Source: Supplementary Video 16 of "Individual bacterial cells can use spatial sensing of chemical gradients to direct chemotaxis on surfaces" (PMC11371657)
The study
The authors use microfluidics, cell tracking and a fluorescent reporter to ask how surface-attached Pseudomonas aeruginosa, which crawl by extending and retracting type IV pili (twitching), sense chemical gradients.

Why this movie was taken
It is one of 16 fields of view in which cells were exposed to a succinate (chemoattractant) gradient whose direction was reversed by 180° during imaging. The cells are a pilT mutant expressing PilT-YFP, a fusion of the pilus retraction motor, shown in white. In this movie the false-colour blue is a dye mixed into the succinate-containing medium (2 mM), so brighter blue means more succinate. The arrow at the bottom points towards increasing succinate. Flow runs from top to bottom. YFP images were taken about every 2.5 min; the printed clock runs from 0.0 to 55.0 min. The movie file includes pauses, and cells scored by the authors are labelled. Single panel; scale bar 10 µm.

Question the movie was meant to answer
What happens to the position of PilT-YFP inside individual cells, particularly those that are not moving, and to cell movement, before and after the gradient changes direction?

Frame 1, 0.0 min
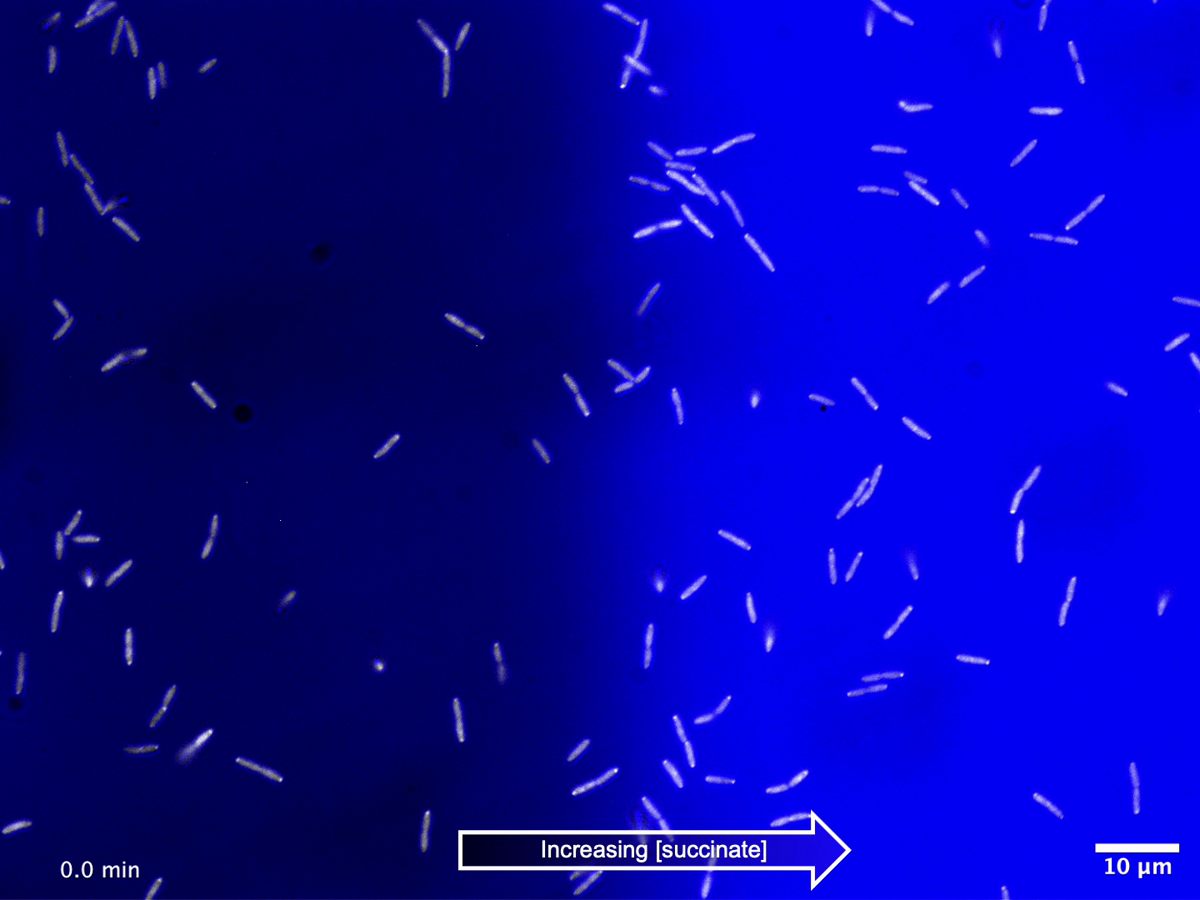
These rods are surface-attached *Pseudomonas aeruginosa*, which twitch by extending type IV pili from their poles, gripping the surface and pulling the filaments back. From other work, PilB powers extension and PilT retraction, and a cell reverses by shifting pilus activity to its opposite pole. PilT-YFP, supplied to cells lacking their own PilT, therefore reports where the retraction motor gathers, though not directly whether it is pulling.

Earlier work showed that twitching cells bias their reversals toward attractants. A cell could compare succinate over time as it moves, or compare concentrations along its own body. Stationary cells help separate these options: in a steady gradient their surroundings barely change, yet their two poles still differ. The gradient reversal itself, however, will also briefly change concentration over time.

Succinate now rises from the dye-poor side to the dye-rich side, most steeply in the middle of the field. Many cells carry diffuse PilT-YFP plus small bright spots at one or both poles, and orientations are mixed, with no obvious common bias toward succinate. Constricted rods are probably dividing. Some blurred, compact cells are probably tilted off the surface, so their brightness cannot be read as polar accumulation. One frame cannot show which cells are moving.

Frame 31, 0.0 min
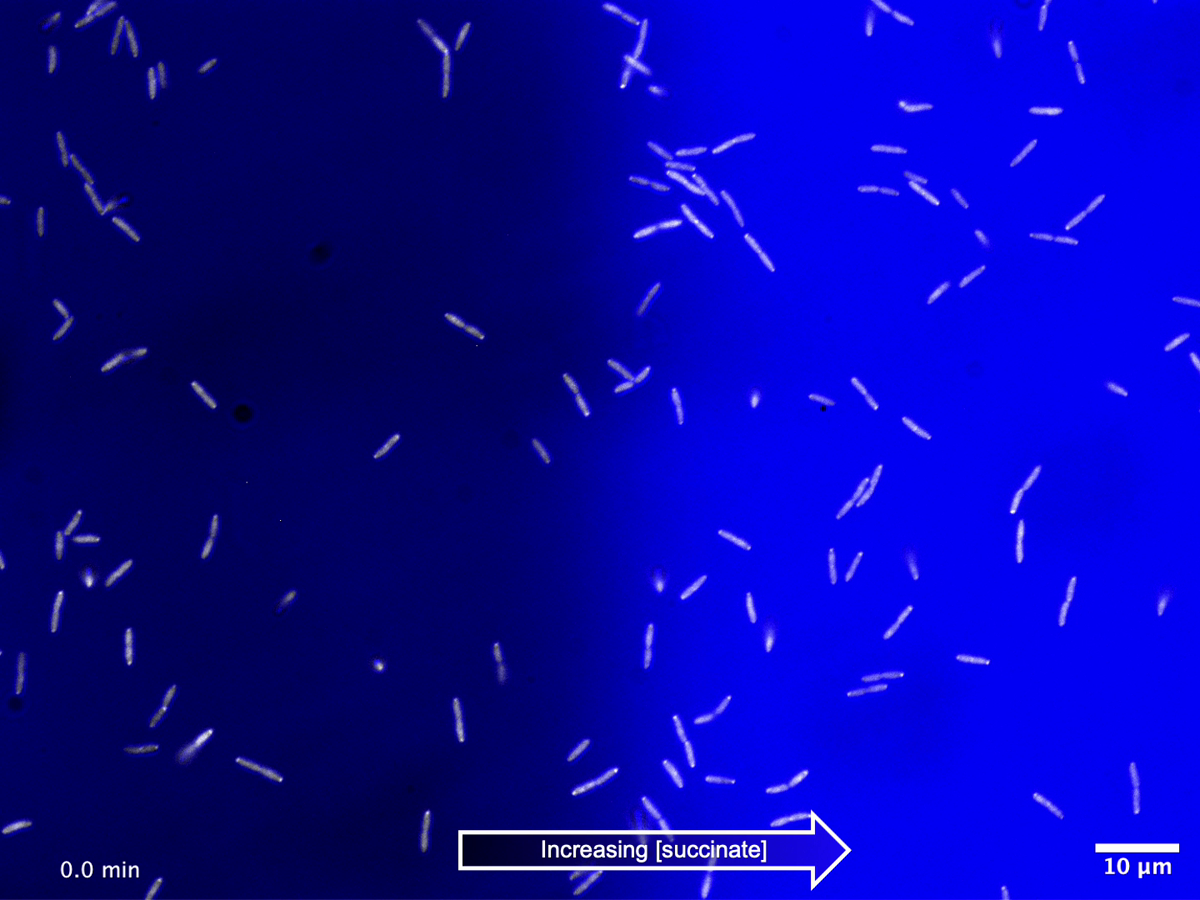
No biological time has passed: the clock still reads 0.0 min, and every cell, PilT-YFP spot and the succinate profile is the same because the movie is paused on its first image. The stillness therefore does not show that these cells are stationary, nor that their PilT-YFP spots are stable. The cells' motility and any pole-to-pole movement of the motor can only be judged once the clock advances.

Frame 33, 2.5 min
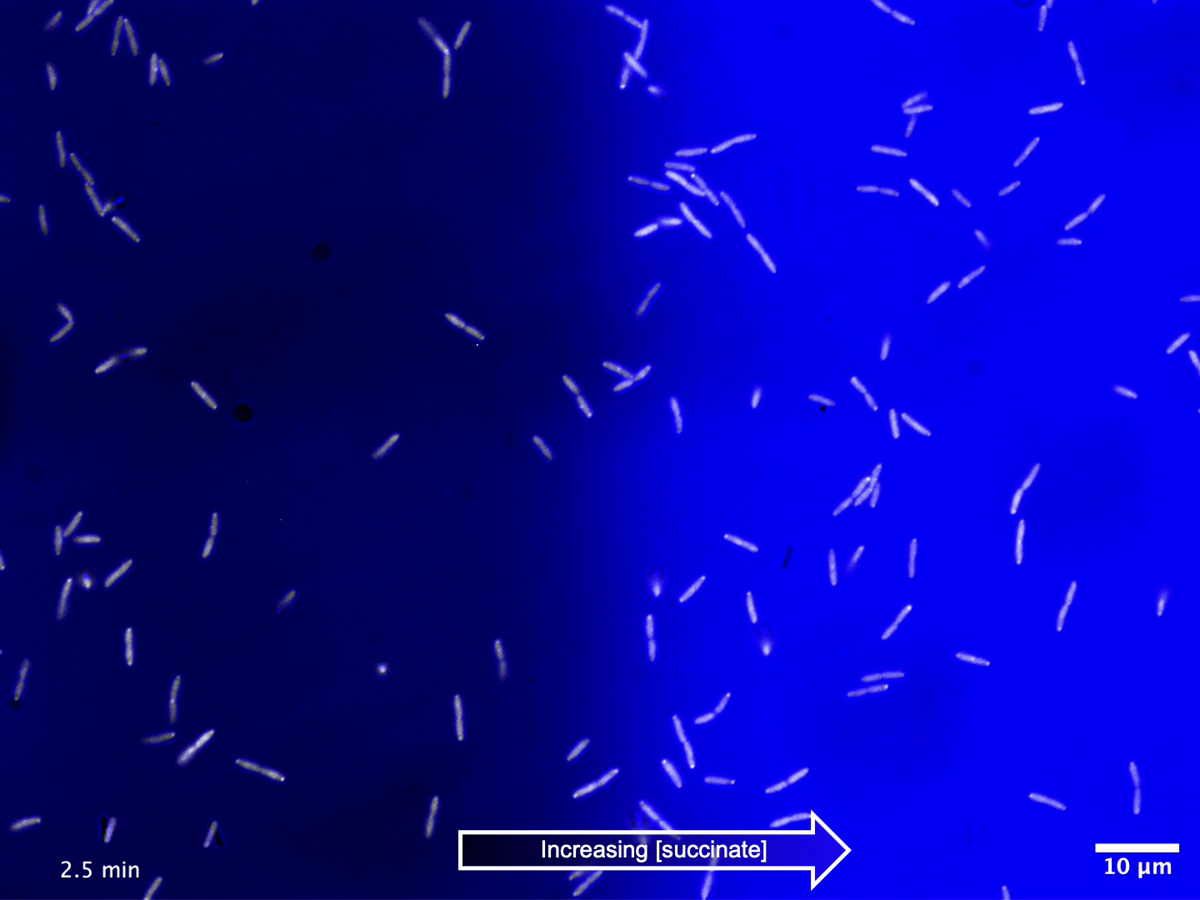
With 2.5 min elapsed, the first real comparison shows that most of these cells barely travel. Many stay within a fraction of a body length, while a few pivot or shift, so both poles of a typical cell still sample nearly the same succinate difference as before. The gradient keeps its original direction, making this baseline behaviour.

Attachment is more dynamic than travel. On the dye-poor side, the bright tilted cell now lies flatter, while a neighbouring rod's lower end has blurred, probably because it lifted off the surface. Such pivoting could come from pili pulling at one pole, or from flow pushing a cell held at one end. Several cells appear or vanish between frames, more likely by attaching and detaching in the flow than by twitching that far.

PilT-YFP spots show no field-wide shift. One constricted rod swings round while keeping a spot at its constriction, perhaps motor gathering at the future daughter poles. Spots in tilting cells remain unreliable.

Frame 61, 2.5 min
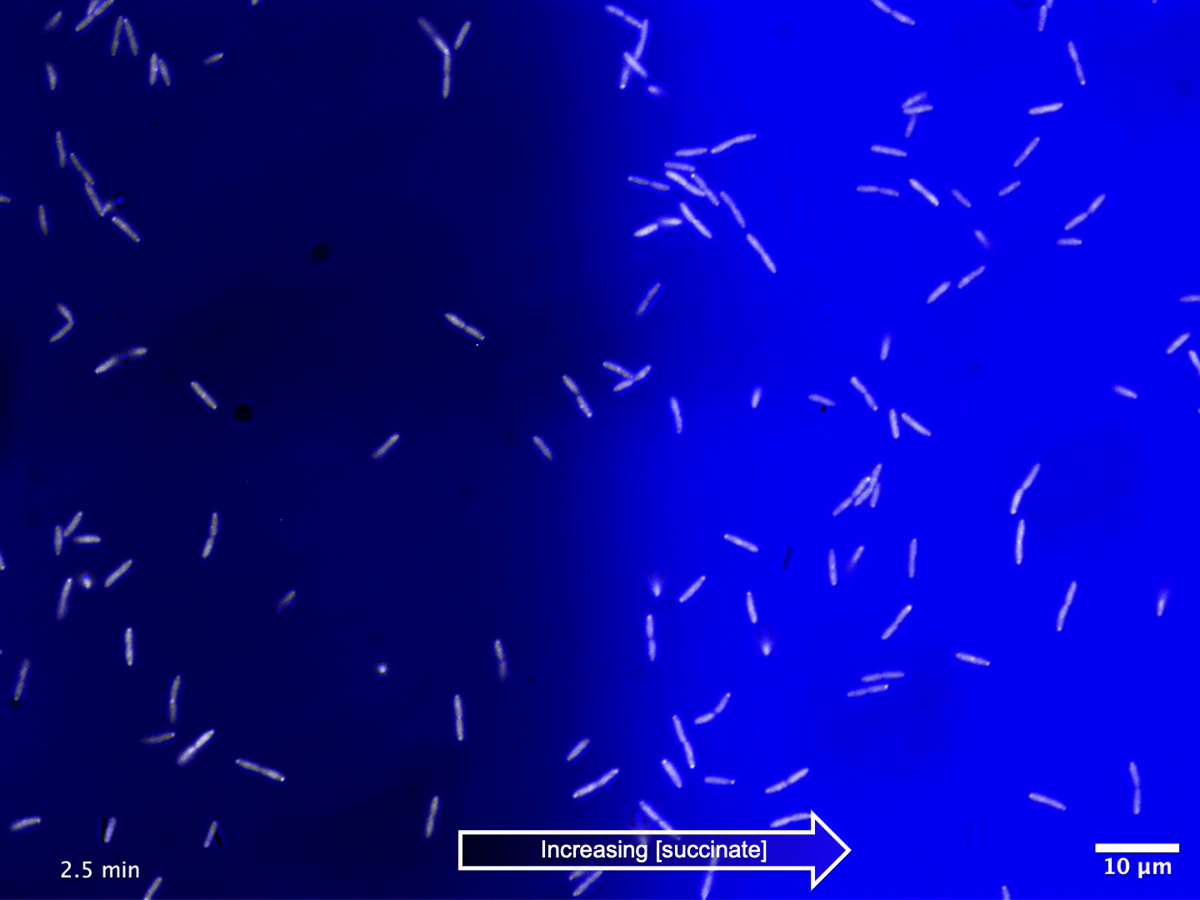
The cells have had no further time to act: the clock still reads 2.5 min, and every rod keeps the same position, tilt and PilT-YFP pattern because the same image is being held. The cells' stillness therefore says nothing about whether they are attached firmly, or how long the retraction motor stays at a pole.

Succinate still increases in its original direction, and the steep zone has not moved. Slight flicker in the dye is too small to mean that the cells' surroundings have changed. The comparison between 0.0 and 2.5 min therefore remains the only evidence for baseline behaviour. One such interval is too short to tell whether a stationary cell's polar PilT-YFP spots are stable or switch between poles, and any response to the gradient reversal is still to come.

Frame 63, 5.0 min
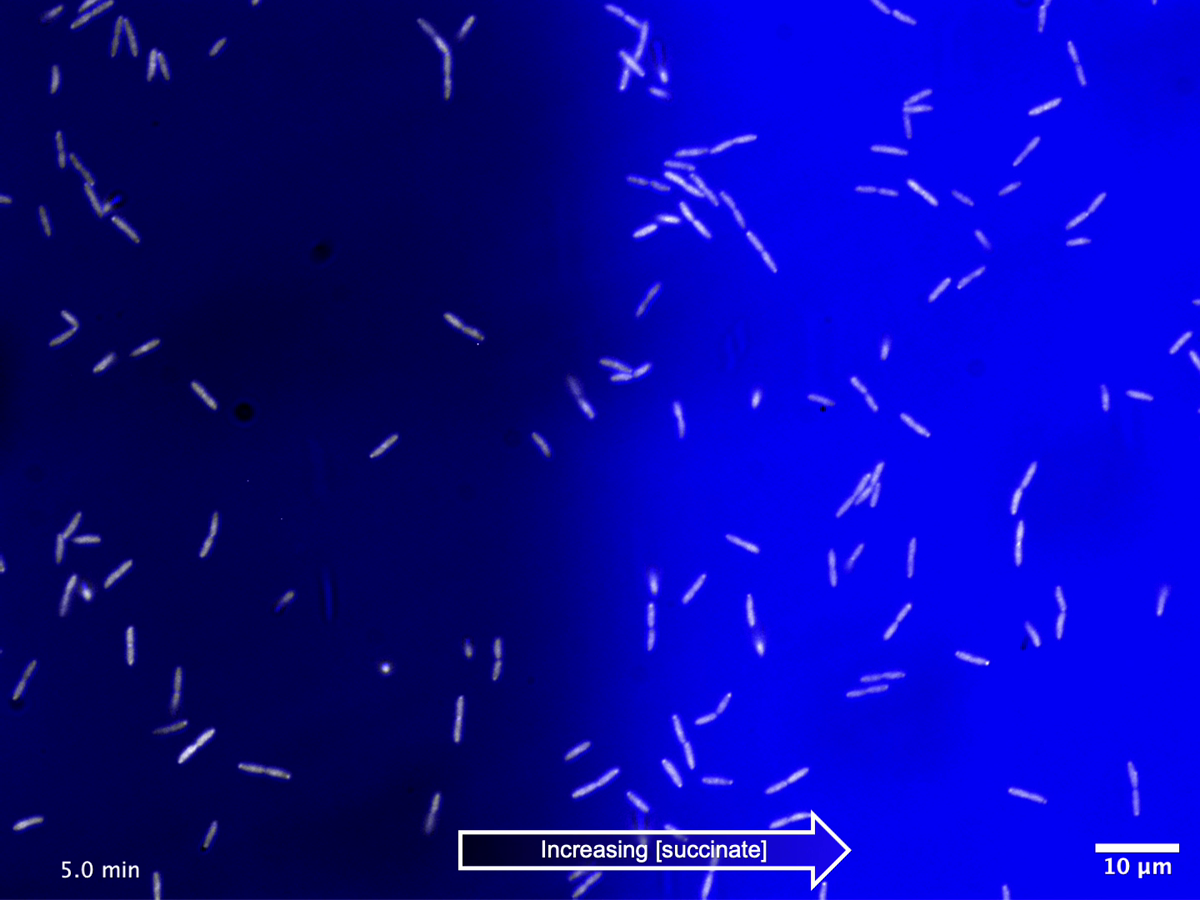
Growth and division are changing this population alongside attachment, while most cells still hardly travel. Near the dye-poor edge, a constricted rod has become two shorter cells with a clear gap between them, so the daughters have separated. A rod in the cluster at the steep part of the gradient has probably done the same. Each separation turns a division site into two new poles, so pole identity, as well as succinate, may influence where PilT gathers.

The dividing rod whose lower half had blurred now lies sharp along its whole length, showing that such lifting is reversible. Another constricted rod nearby does the opposite, its upstream half blurring while its downstream half stays in focus, so one end probably remains anchored. A few cells again appear or vanish, consistent with exchange with the flow.

Succinate keeps its original direction, and PilT-YFP shows no shared polar shift. Spots that sharpen as a cell settles cannot be read as motor recruitment.

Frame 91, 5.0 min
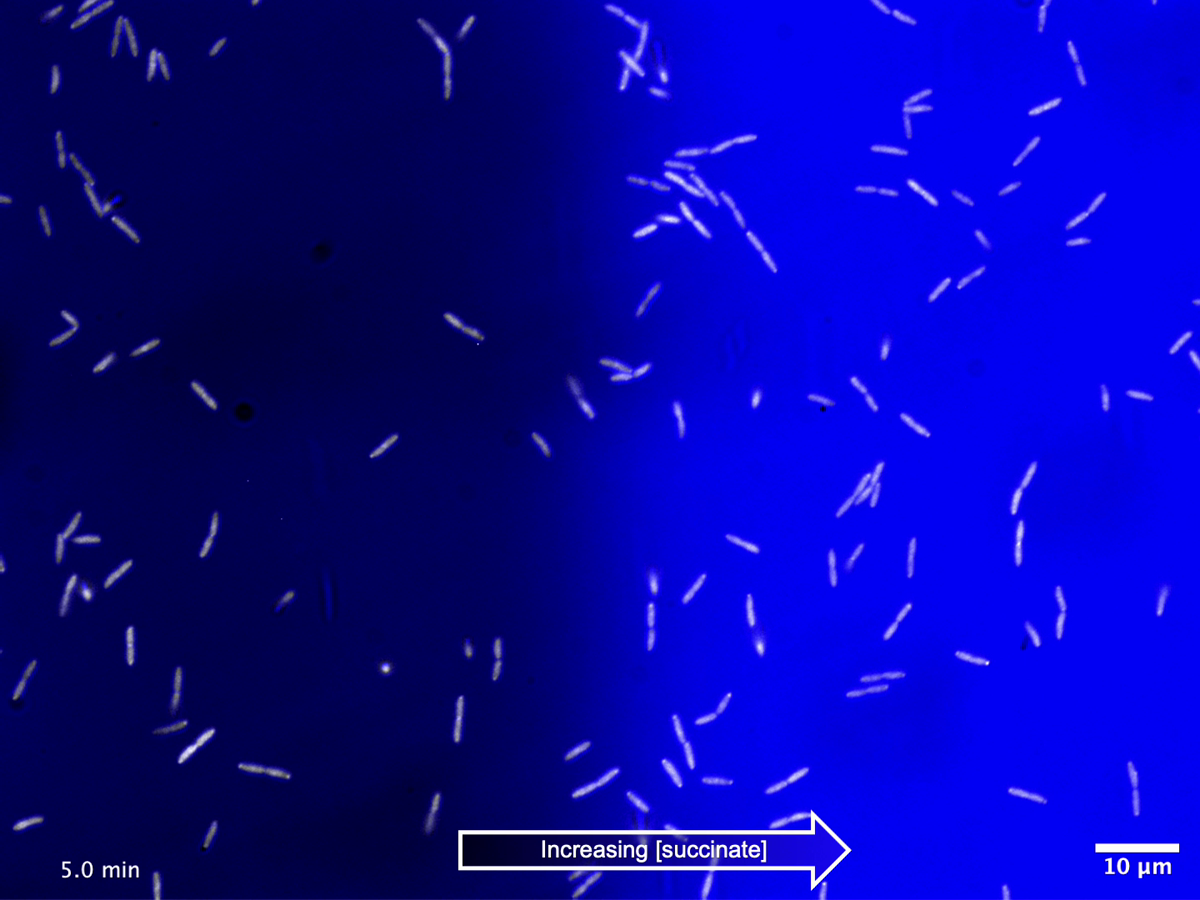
The cells have had no further time to move, divide or redistribute PilT-YFP. The clock still reads 5.0 min, and every rod, including the newly separated daughters and the cells lifted at one end, is identical because the image is being held. This adds no evidence about how long the retraction motor stays at a pole, so the baseline still rests on two intervals of 2.5 min.

Succinate keeps its original direction. Cells straddling the steep middle zone should experience the largest difference between their poles, especially those lying along the gradient; rods lying across it have poles at nearly equal concentrations. Farther into the succinate-rich side the dye levels off without reaching the limit of the display, so those cells probably do sit in a much shallower gradient. Any later PilT response should therefore be judged against each cell's orientation and position.

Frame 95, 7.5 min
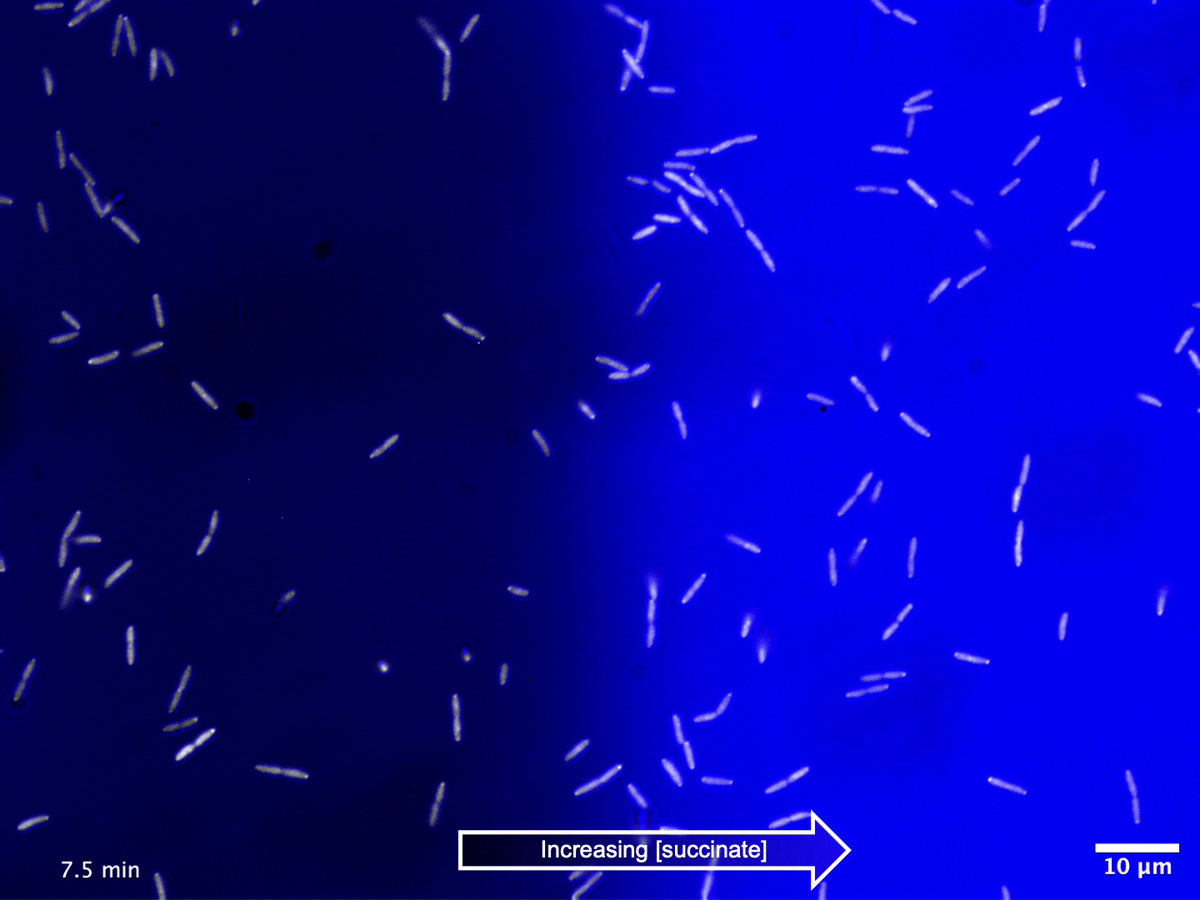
Division is now splitting cells with different fates, while most other cells stay put. At the foot of the steep zone, the constricted rod with a lifted upstream half is reduced to one short cell where its downstream half lay. The upstream daughter has probably separated and been lost to the flow, which fits the earlier idea that one end was anchored. Nearer the dye-poor side, another constricted rod has become one short cell, and a second short cell lies about 8 µm upstream. If that is its sister, it moved against the flow, implying active pulling rather than drift; a newly attached cell remains possible.

Travel shows no shared bias: one long rod on the dye-poor side advances about 2 µm up the gradient, while a rod on the succinate-rich side moves a similar distance down it. The former keeps a PilT-YFP spot at its leading pole, consistent with retraction there, but no field-wide polar shift appears. The gradient remains unreversed.

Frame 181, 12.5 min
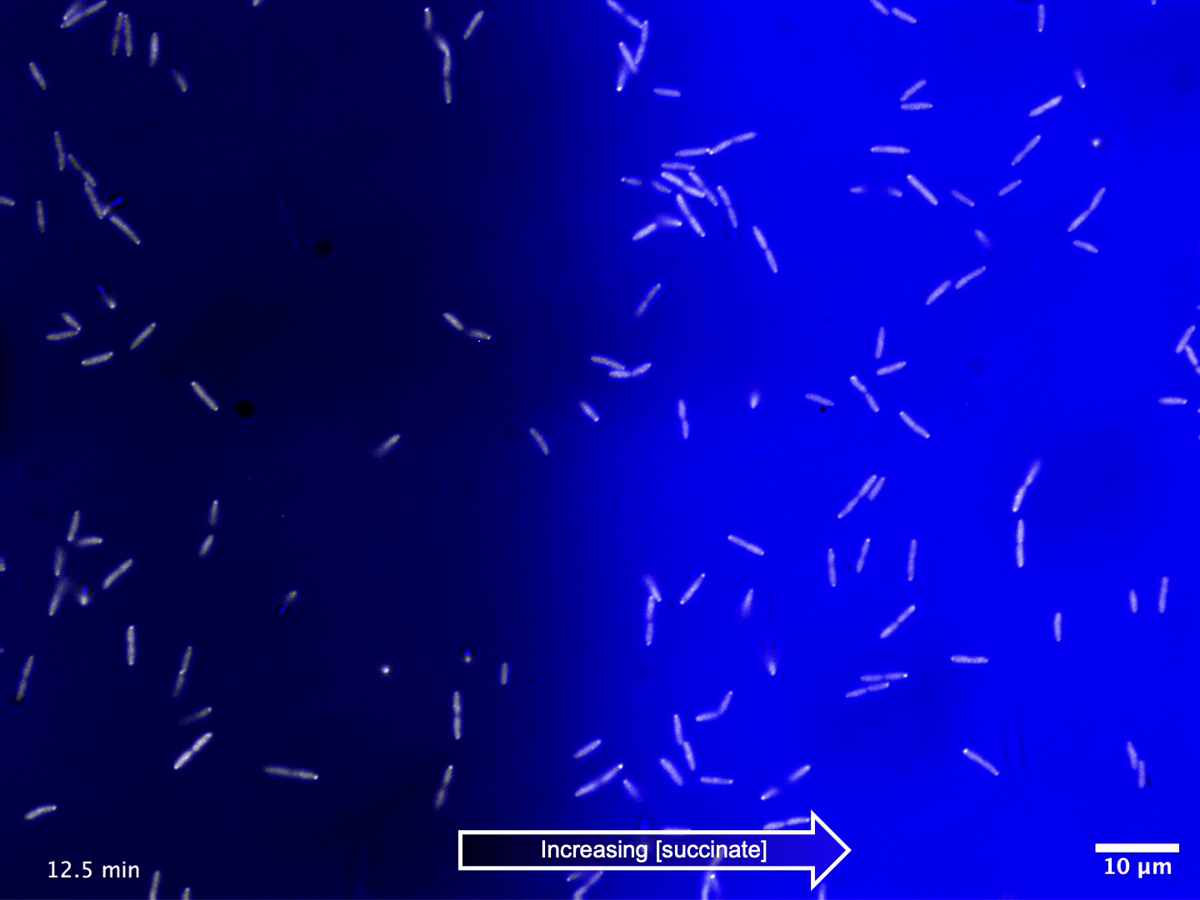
Division and exchange with the flow remain the main changes, and most cells still barely travel under the unreversed gradient. On the dye-poor side, two constricted rods have opened clear gaps, while another bends at its constriction. Near the far succinate-rich edge, a dividing rod folds so that its daughters partly overlap, probably as the link between them weakens.

Two rods do show sustained crawling. One on the succinate-rich side covers about 4 µm in two similar steps, down-gradient and partly against the flow, so pili are probably pulling it. The long dye-poor rod creeps another micrometre up-gradient, its PilT-YFP spot distinct at the leading pole, consistent with retraction there. The directions still conflict.

The short cell suggested earlier as a sister that crawled upstream is gone by 10.0 min, making a brief attachment at least as likely. Among stationary cells, PilT-YFP shows no common polar shift; some sharper spots may reflect focus.

